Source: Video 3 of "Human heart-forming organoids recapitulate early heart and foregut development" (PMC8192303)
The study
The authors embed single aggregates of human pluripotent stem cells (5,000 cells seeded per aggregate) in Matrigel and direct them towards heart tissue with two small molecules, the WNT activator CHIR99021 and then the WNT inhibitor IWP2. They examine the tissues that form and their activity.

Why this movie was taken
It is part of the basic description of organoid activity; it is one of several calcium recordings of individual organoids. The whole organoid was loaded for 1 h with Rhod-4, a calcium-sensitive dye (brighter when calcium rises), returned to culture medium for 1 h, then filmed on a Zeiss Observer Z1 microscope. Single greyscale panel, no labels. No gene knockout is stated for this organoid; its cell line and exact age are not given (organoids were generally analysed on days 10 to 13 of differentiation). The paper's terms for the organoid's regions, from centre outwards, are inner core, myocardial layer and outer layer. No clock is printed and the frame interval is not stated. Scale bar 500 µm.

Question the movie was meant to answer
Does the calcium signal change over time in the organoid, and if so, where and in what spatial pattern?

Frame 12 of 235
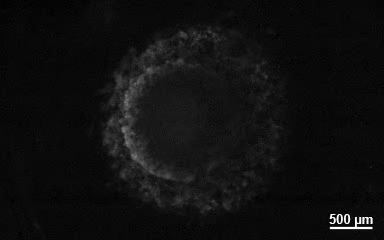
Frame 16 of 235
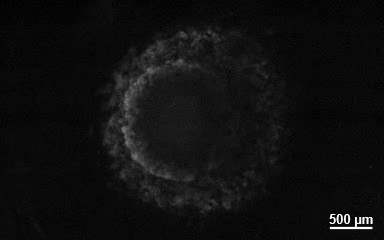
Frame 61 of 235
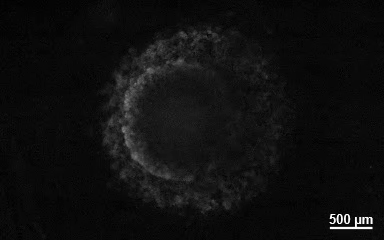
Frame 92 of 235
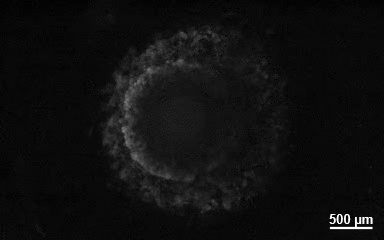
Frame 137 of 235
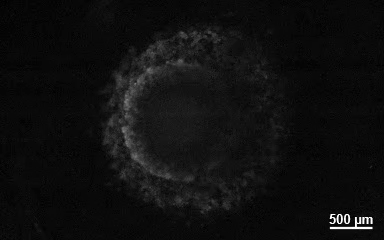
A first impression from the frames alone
One region drops beats in a Wenckebach-like pattern while the rest of the organoid keeps a constant rhythm. Seen: the lower flank fires about every 15 frames. The lower dim side misses the beats that start near frames 10, 55, 100, 145 and 206. Its delay after the flank lengthens before each miss (5 then 11, 7 then 9, 7 then 8, 6 then 8 then 12 frames) and is short again afterwards (5 to 7 frames). Known: lengthening delay followed by a dropped beat marks rate-dependent conduction block in heart tissue. Inference: the organoid has a functional region that relays like a weak conduction junction, without being designed to. The main caution is that this region is very dim, so video compression could hide or delay faint transients.

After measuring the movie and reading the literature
One organoid patch mostly skips every third beat
In one lab-grown heart organoid the calcium wave keeps a steady rhythm, but one small dim patch failed to respond to 5 of 14 beats, and in all 4 complete cycles its response came later before the skipped beat, a pattern that resembles a weak electrical junction but whose cause is untested.

What cannot be tested comes first: only pacing with a voltage dye would show whether this is conduction block, and that cannot be done on a movie. Comparing models gave a split answer: a conduction rule fits all ten firings better (1.0 vs 3.1 frames) but predicts left-out firings worse overall (4.3 vs 3.5), through one beat near the threshold.

What is seen is clear. A calcium wave starts on the left of the organoid and runs round the ring along an upper and a lower arm, once every 15.1 frames. One contiguous patch on the dim lower right does not keep this rhythm. It misses 5 of 14 beats, the five the first reader named. On those beats its signal rises by at most 0.03, against 0.27-0.50 on the nine captured beats, while similarly dim tissue rises on 14 of 14. Exactly the same misses return in 314 of 378 analysis settings. Motion and repeated frames do not explain it.

In 4 of 4 complete cycles the delay grows before the miss (4.0, 7.9; 4.6, 6.0; 4.4, 5.9; 4.1, 5.7, 7.0) and is short afterwards. On averaged beats the extra delay and the failure lie within about 12 pixels at the flank's edge. This resembles rate-dependent block at a weak junction. A free-running clock does not reproduce the locking to the host.

The relay account is too simple. Only 6 of 11 firings travel clearly outward from the flank; 3 are nearly simultaneous and 2 reversed. Some late firings may enter by an inner route or arise locally, and a slow pacemaker captured by its neighbours remains possible. On 5 of 5 missed beats the upper arm reaches the patch's edge without capturing its centre, with small partial rises nearby. One-way block is an inference from this.

Neither of the two other calcium movies shows such a patch (0 of 53 and 0 of 34 blocks), so the finding concerns one organoid. The paper mentions only an initiation point, and the figures viewed plot no calcium.

One-way and partial block are known in patchy rat cardiac monolayers, Wenckebach-type block in simulation, and delay before block in stressed human engineered tissue. What is left as new, within a limited search, is spontaneous 3:2 and 4:3 grouping in an unpaced human heart-forming organoid: a new case of a known kind.

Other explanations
1. The patch is a slower pacemaker captured by the host (modulated parasystole). For: 2 of 11 firings reversed, the early 224.9 event, better leave-one-out error for a simple oscillator (3.5 vs 4.3 frames). Against: intervals are not near constant (SD 5.4), a free 22-frame clock did not reach the observed locking in 20,000 runs, and the one oscillator form tried fits all data worse (3.1 vs 1.0 frames). Other oscillator forms were not tried. About 27%.
2. Two entry routes: lower flank for early beats, the inner strip near (230,124)-(234,136) for late ones; it rises near +4 frames on average in captured classes and is nearly silent on missed ones. For: order reversal. Against: the strip may be part of the patch. About 13%, compatible with the main explanation.
3. Voltage follows 1:1 but the calcium transient fails. Against: delay grows and failure is abrupt in space. Not excluded by dye alone. About 3%.
4. Compression, dimness or motion. Against: equally dim tissue is 1:1, no measurable shift, misses robust to ROI choice. About 2%.

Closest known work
Nearest opened: PMC6438583 (matched passages). Rat cardiac monolayers with 70% non-conducting cells; all 6 large samples had 2-5 areas of unidirectional block plus bidirectional blocks. Same: patchy myocardium with local, direction-dependent block. Differs: 2D, rat, stimulated; no beat-by-beat Wenckebach cycle in the passages read. Left as new: spontaneous 3:2 and 4:3 grouping with growing delay in a self-organised human organoid.
PMC4935945 (matched passages): simulation of 1:2 'dynamical Wenckebach block' at a heterogeneity; not experimental, not 3:2.
PMC13710728 (matched passages): human engineered heart tissue, progressive delay before block under drug and low potassium/magnesium; provoked, with reentry.
PMC11838751 (matched passages): organoid activation maps; no Wenckebach or conduction-block match.
PMC11035500 (matched passages): multi-chamber cardioids, calcium spread between chambers; no block in passages read.
PMC8485820 (not opened, search abstract): 3:2 and 4:3 grouping in a patient's His bundle.
PMC8192303 (source, opened): same movie, initiation point only.

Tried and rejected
Block-by-block missed-beat counter: rejected, it failed to find the known patch. Subharmonic fraction map: found the patch but also weak edge and scale-bar blocks; replaced by the peak count with a positive control. Independent 22-frame pacemaker: rejected by simulation. Motion, duplicated frames, dimness: rejected. Model comparison: not decisive, because full fit and leave-one-out disagree. Upper right as the source of the late firings: at 50.5 and 200.8 the point (262,124) between the two rises later than the patch on average (+11.0 vs about +7.8), so not supported. Times in seconds not given; the frame rate is unknown.

